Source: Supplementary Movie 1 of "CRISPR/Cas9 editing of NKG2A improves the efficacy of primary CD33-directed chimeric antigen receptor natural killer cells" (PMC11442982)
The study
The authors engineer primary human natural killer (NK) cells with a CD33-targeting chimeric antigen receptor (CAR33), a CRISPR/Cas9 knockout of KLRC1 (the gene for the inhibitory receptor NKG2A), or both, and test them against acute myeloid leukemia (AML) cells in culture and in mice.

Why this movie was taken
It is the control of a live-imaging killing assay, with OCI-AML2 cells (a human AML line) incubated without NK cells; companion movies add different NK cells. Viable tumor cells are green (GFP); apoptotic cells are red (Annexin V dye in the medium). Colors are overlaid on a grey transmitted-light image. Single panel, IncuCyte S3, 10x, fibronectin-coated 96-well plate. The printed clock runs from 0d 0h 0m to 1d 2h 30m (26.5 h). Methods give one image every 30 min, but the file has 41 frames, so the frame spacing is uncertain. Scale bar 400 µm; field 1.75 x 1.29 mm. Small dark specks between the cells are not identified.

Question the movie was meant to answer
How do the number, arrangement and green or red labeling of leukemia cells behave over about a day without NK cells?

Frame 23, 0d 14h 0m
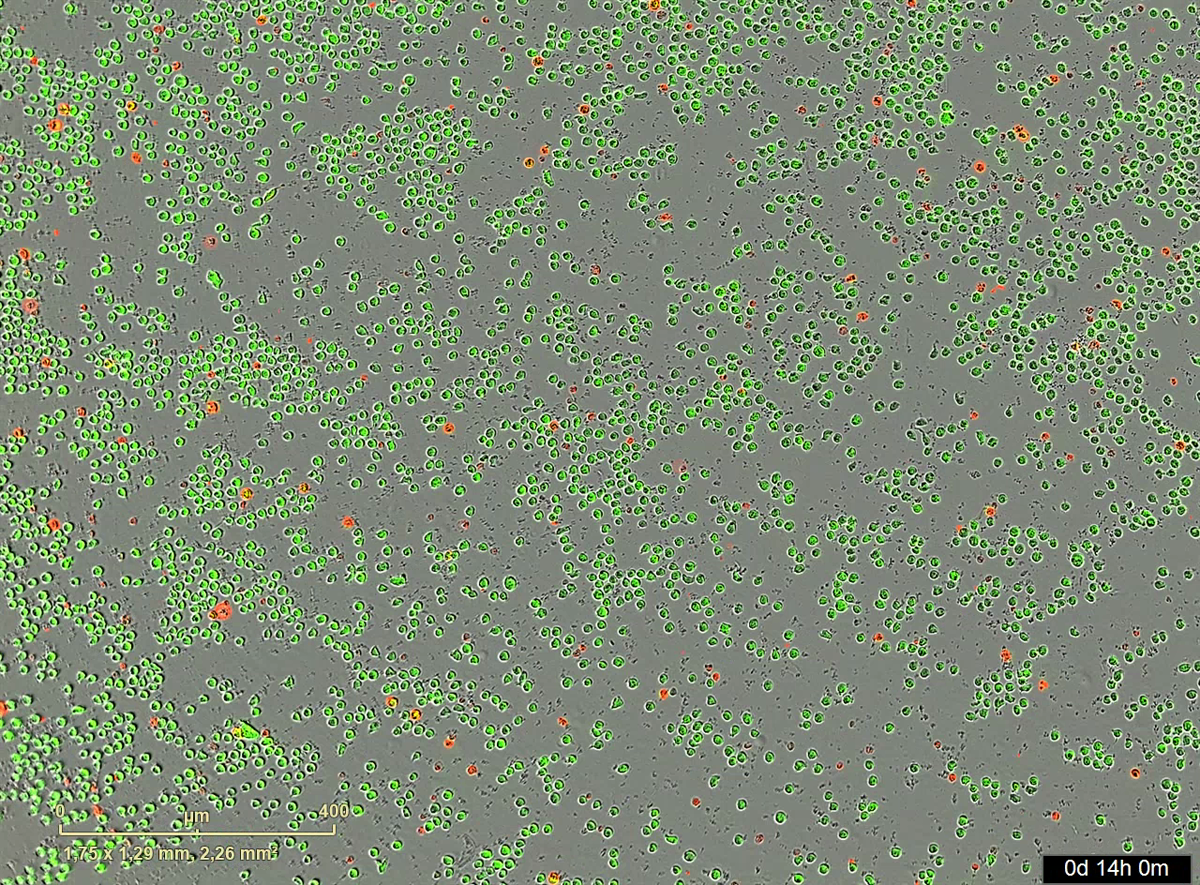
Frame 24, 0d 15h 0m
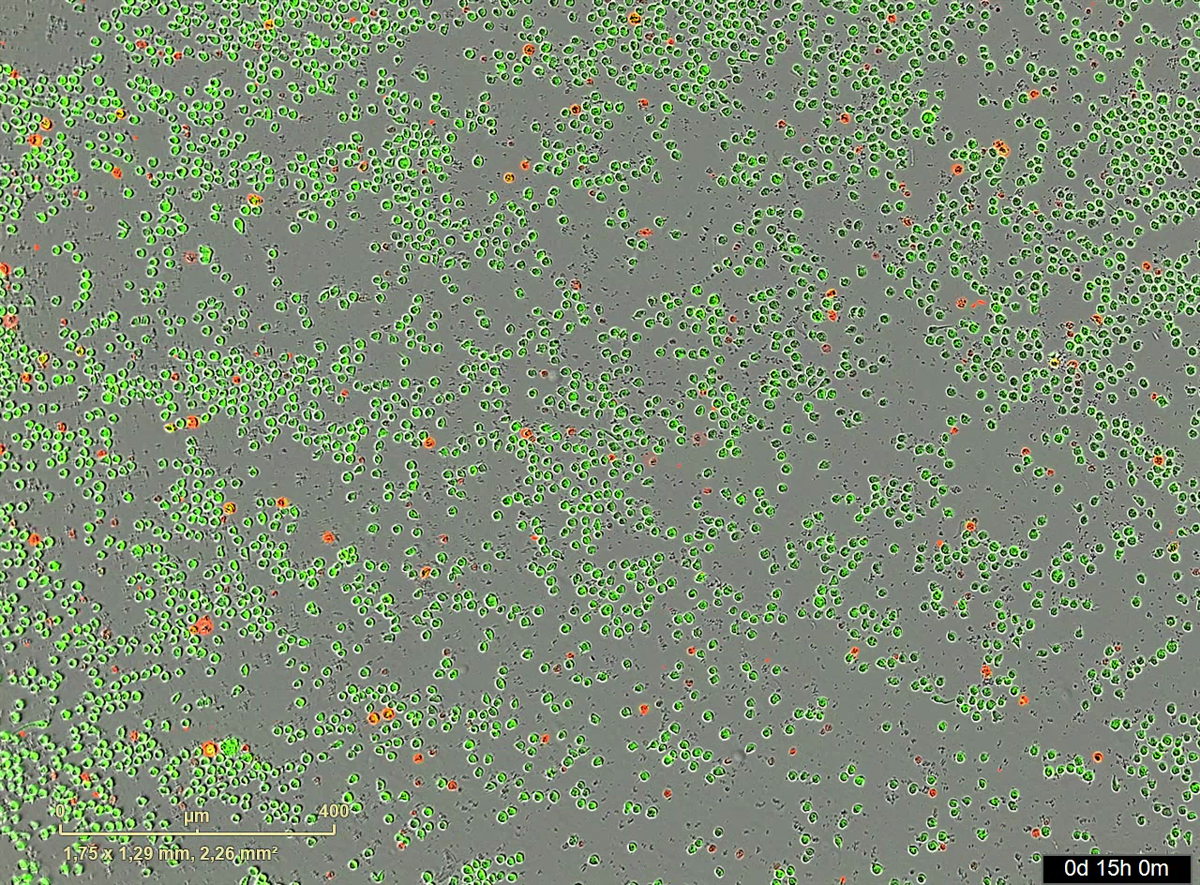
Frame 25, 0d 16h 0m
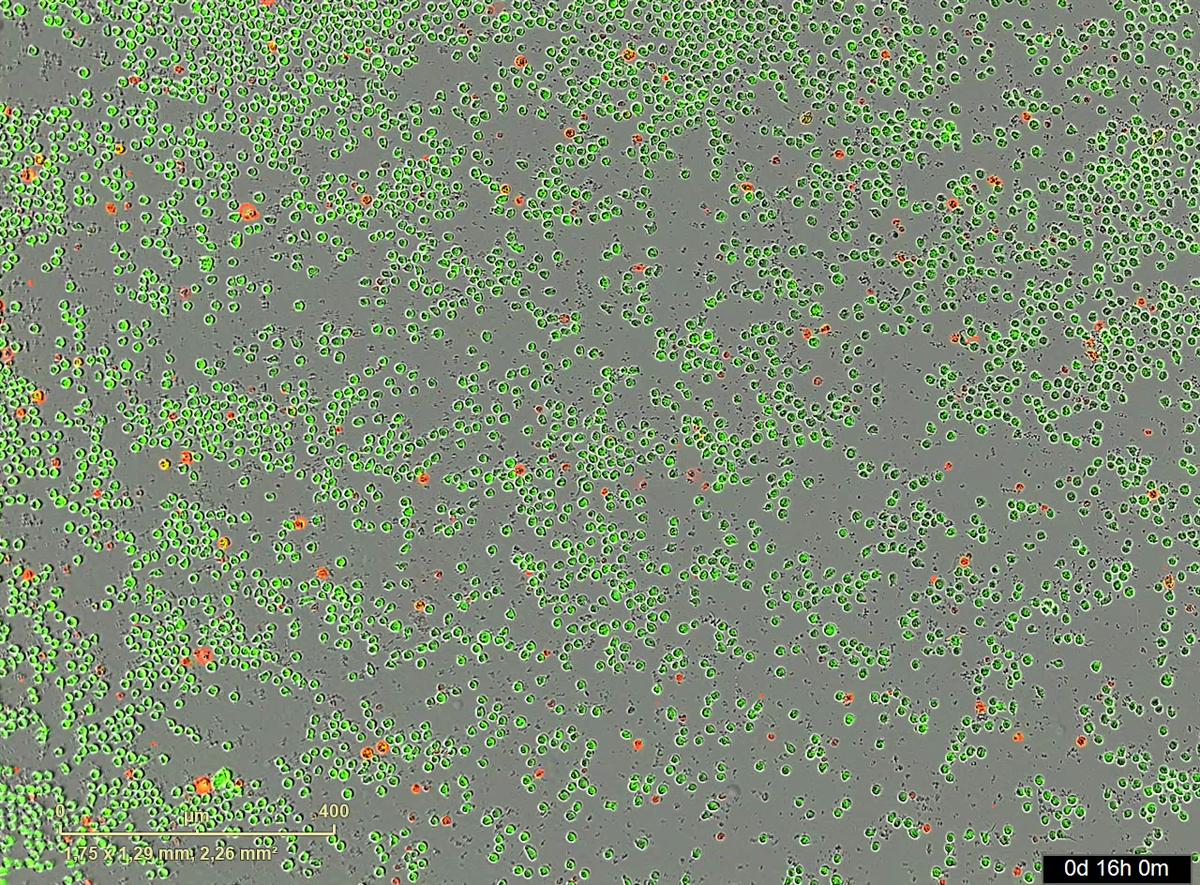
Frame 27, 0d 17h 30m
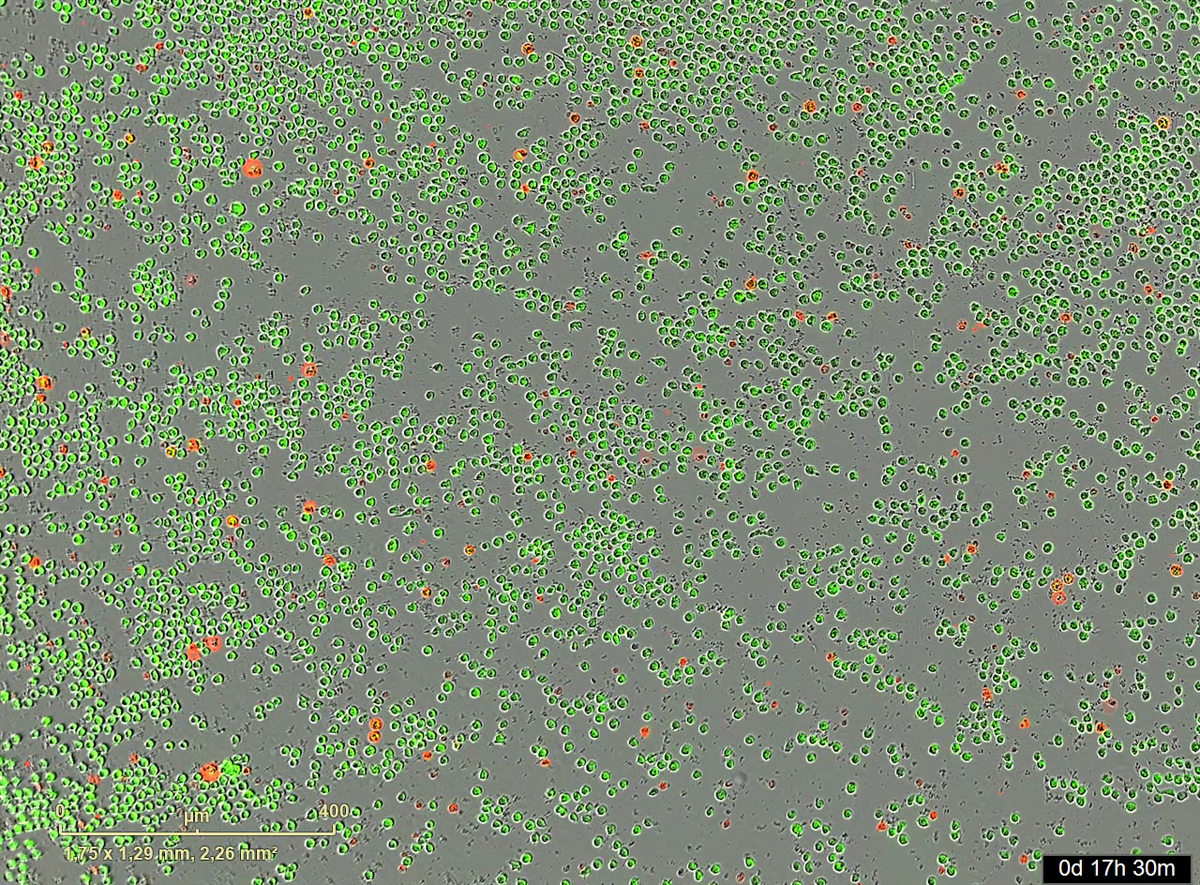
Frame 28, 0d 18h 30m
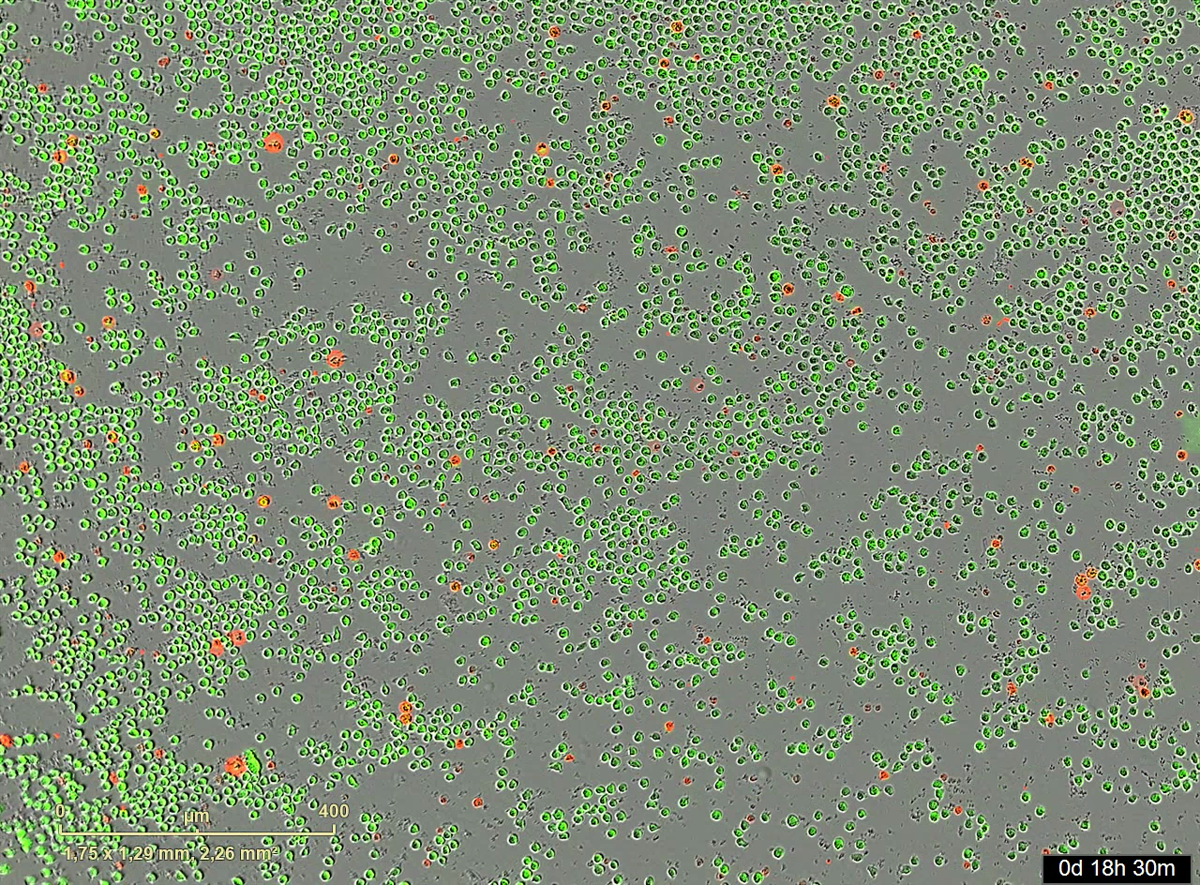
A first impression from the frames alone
A large bright GFP-positive body stays with one corpse for about 12 h while switching between wedge, mottled mass, smooth sphere and irregular shape. Frames: most living contacts loosen within an hour or two, but this body stays beside the cell that gained Annexin V at 14h. It is a wedge at 14h, mottled at 15-19h, a smooth bright sphere wider than normal blasts at 22h-1d 0h, and irregular again by the end. A bright knot near this place is visible from about 9h30 and may be its precursor. A smooth sphere fits one large cell better than a pile. Inference: candidates are a polyploid cell, a fused cell, a cell-in-cell structure, a phagocyte feeding on the corpse, or a tightly contracted cluster. Rounding before a failed division is also possible, because it becomes irregular without an obvious split into two.

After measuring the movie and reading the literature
One anchored giant leukemia cell changes shape
In an untreated leukemia culture, one very large green body, probably a single giant cell, stays on one spot for about 17 hours, is a smooth sphere for about two and a half hours, and then turns irregular with a ragged green piece beside it, with no sign that it eats the dead cells next to it.

The body is real, and it is one body in one movie. Number of nuclei, DNA content and membranes cannot be tested here, so 'one giant cell' is the likeliest reading, not a shown fact.

After registering frames on fixed specks, a large green mass can be followed from 8 h, with a bright mass behind the scale bar before that. From 9.5 h it stays on one small patch to the end. It thus settled about 4 h before the left-hand cell turned Annexin V-positive. A small remnant on its right had been there longer. Shared anchoring in a debris patch would explain the long partnership more simply than a bond with one corpse; this is untested.

Its shape goes from ragged to wedge and rod, then a smooth sphere in all five frames from 22 h to 24.5 h, then irregular. In three clean frames the sphere is 29-32 µm across its halo, against a median of 16.8 µm for 27 isolated neighbors; two other sphere frames gave inflated values because neighbors touch. A strict search for solid green discs found this body in 14 frames and no other cell of that size in the movie. Smaller large cells with one outline are visible in NT-NK and KLRC1ko stills, but the search is swamped by clusters there, so I cannot say how common such cells are.

Feeding is not supported. The corpse's red area rises to 810 µm2, falls to about 350 and then stays level. The fall alone could suggest uptake, but red inside the body is zero in 17 of 17 frames while the same test detects the corpse.

At 25 h a cap sits on the sphere, and then a ragged green piece of 220-250 µm2 lies above an irregular body. It could be an unequal or failed division, a shed fragment, or a neighbor. Green in the box rises rather than being shared out, which goes against simple partition.

The source paper's Fig. 4 plots total green and shows one low-resolution control still, and the passages I read do not mention large cells. The nearest paper opened, PMC9046281, shows K562 giants budding small progeny. What is left is one OCI-AML2 example with unknown ploidy. A live DNA dye at 5 min intervals would settle it.

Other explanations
1. Tight cluster of normal blasts (about 13%). For: mottled, lobed look in frames 14-26; neighbors touch it; bright touching lobes at 13-14. Against: smooth sphere in 5 consecutive frames; real piles show separate outlines. Not excluded without nuclei.

2. Phagocyte feeding, or cell-in-cell with a red corpse (about 5%). For: long contact with two Annexin V+ bodies; red area does fall from 810 to 350 µm2 between frames 28 and 36. Against: the body was on the spot about 4 h before the left corpse reddened; red area is then flat; red inside the body is 0 in 17 of 17 frames, where the test detects both corpse controls. A corpse that had lost its red, or a live inner cell, would be missed.

3. Giant formed by fusion during the movie. Cannot tell: frames 10-12 are behind the scale bar. This concerns origin.

4. Artefact (splice, drift, focus). Specks register in every frame, and neighbors look normal.

5. A specific bond with the corpse. Against: the corpse came later and both lie in one debris patch; shared anchoring is simpler (inference, untested).

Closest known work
PMC9046281 (opened, passages by keyword): polyploid giant cells in K562, more frequent with SF3B1 K700E; time-lapse shows small daughters by 73 h, produced by budding, and fusion with neighbors. Same: giant cells in a myeloid leukemia line, small cells produced by a giant. Differs: K562, methylcellulose, ploidy shown. Left as new here: only one OCI-AML2 example on fibronectin, with anchoring and a 2.5 h sphere; ploidy and budding are unproven.

PMC4673286 (opened, passages by keyword): drug-induced mitotic slippage and polyploidy in AML lines. Differs: drug-driven.

Abstract only, not opened: PMC4089188 and PMC9957731 (asymmetric division of giant cancer cells); PMC10267270 (giant cells in blood of patients with MDS).

One search for OCI-AML2 giant cells found none, which is weak evidence of absence.

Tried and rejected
Integrated green before and after the piece appears: not a conservation test (processed overlay, neighbors enter the box), and it rose, against simple partition. Ray-based area: leaks into neighbors; one frame failed. Counting giants across movies: swamped by clusters, both with the loose search and the strict one. Tracking giants in NT-NK and KLRC1ko: registration failed (peak z about 4.5). A second, smaller and mobile large cell in the main movie (registered near 930,140, about frames 15-24) is lost in the crowd with no division seen, and does not pass the strict search. My first draft called giants part of the line's normal variation: withdrawn as wider than the count. Efferocytosis: not supported.

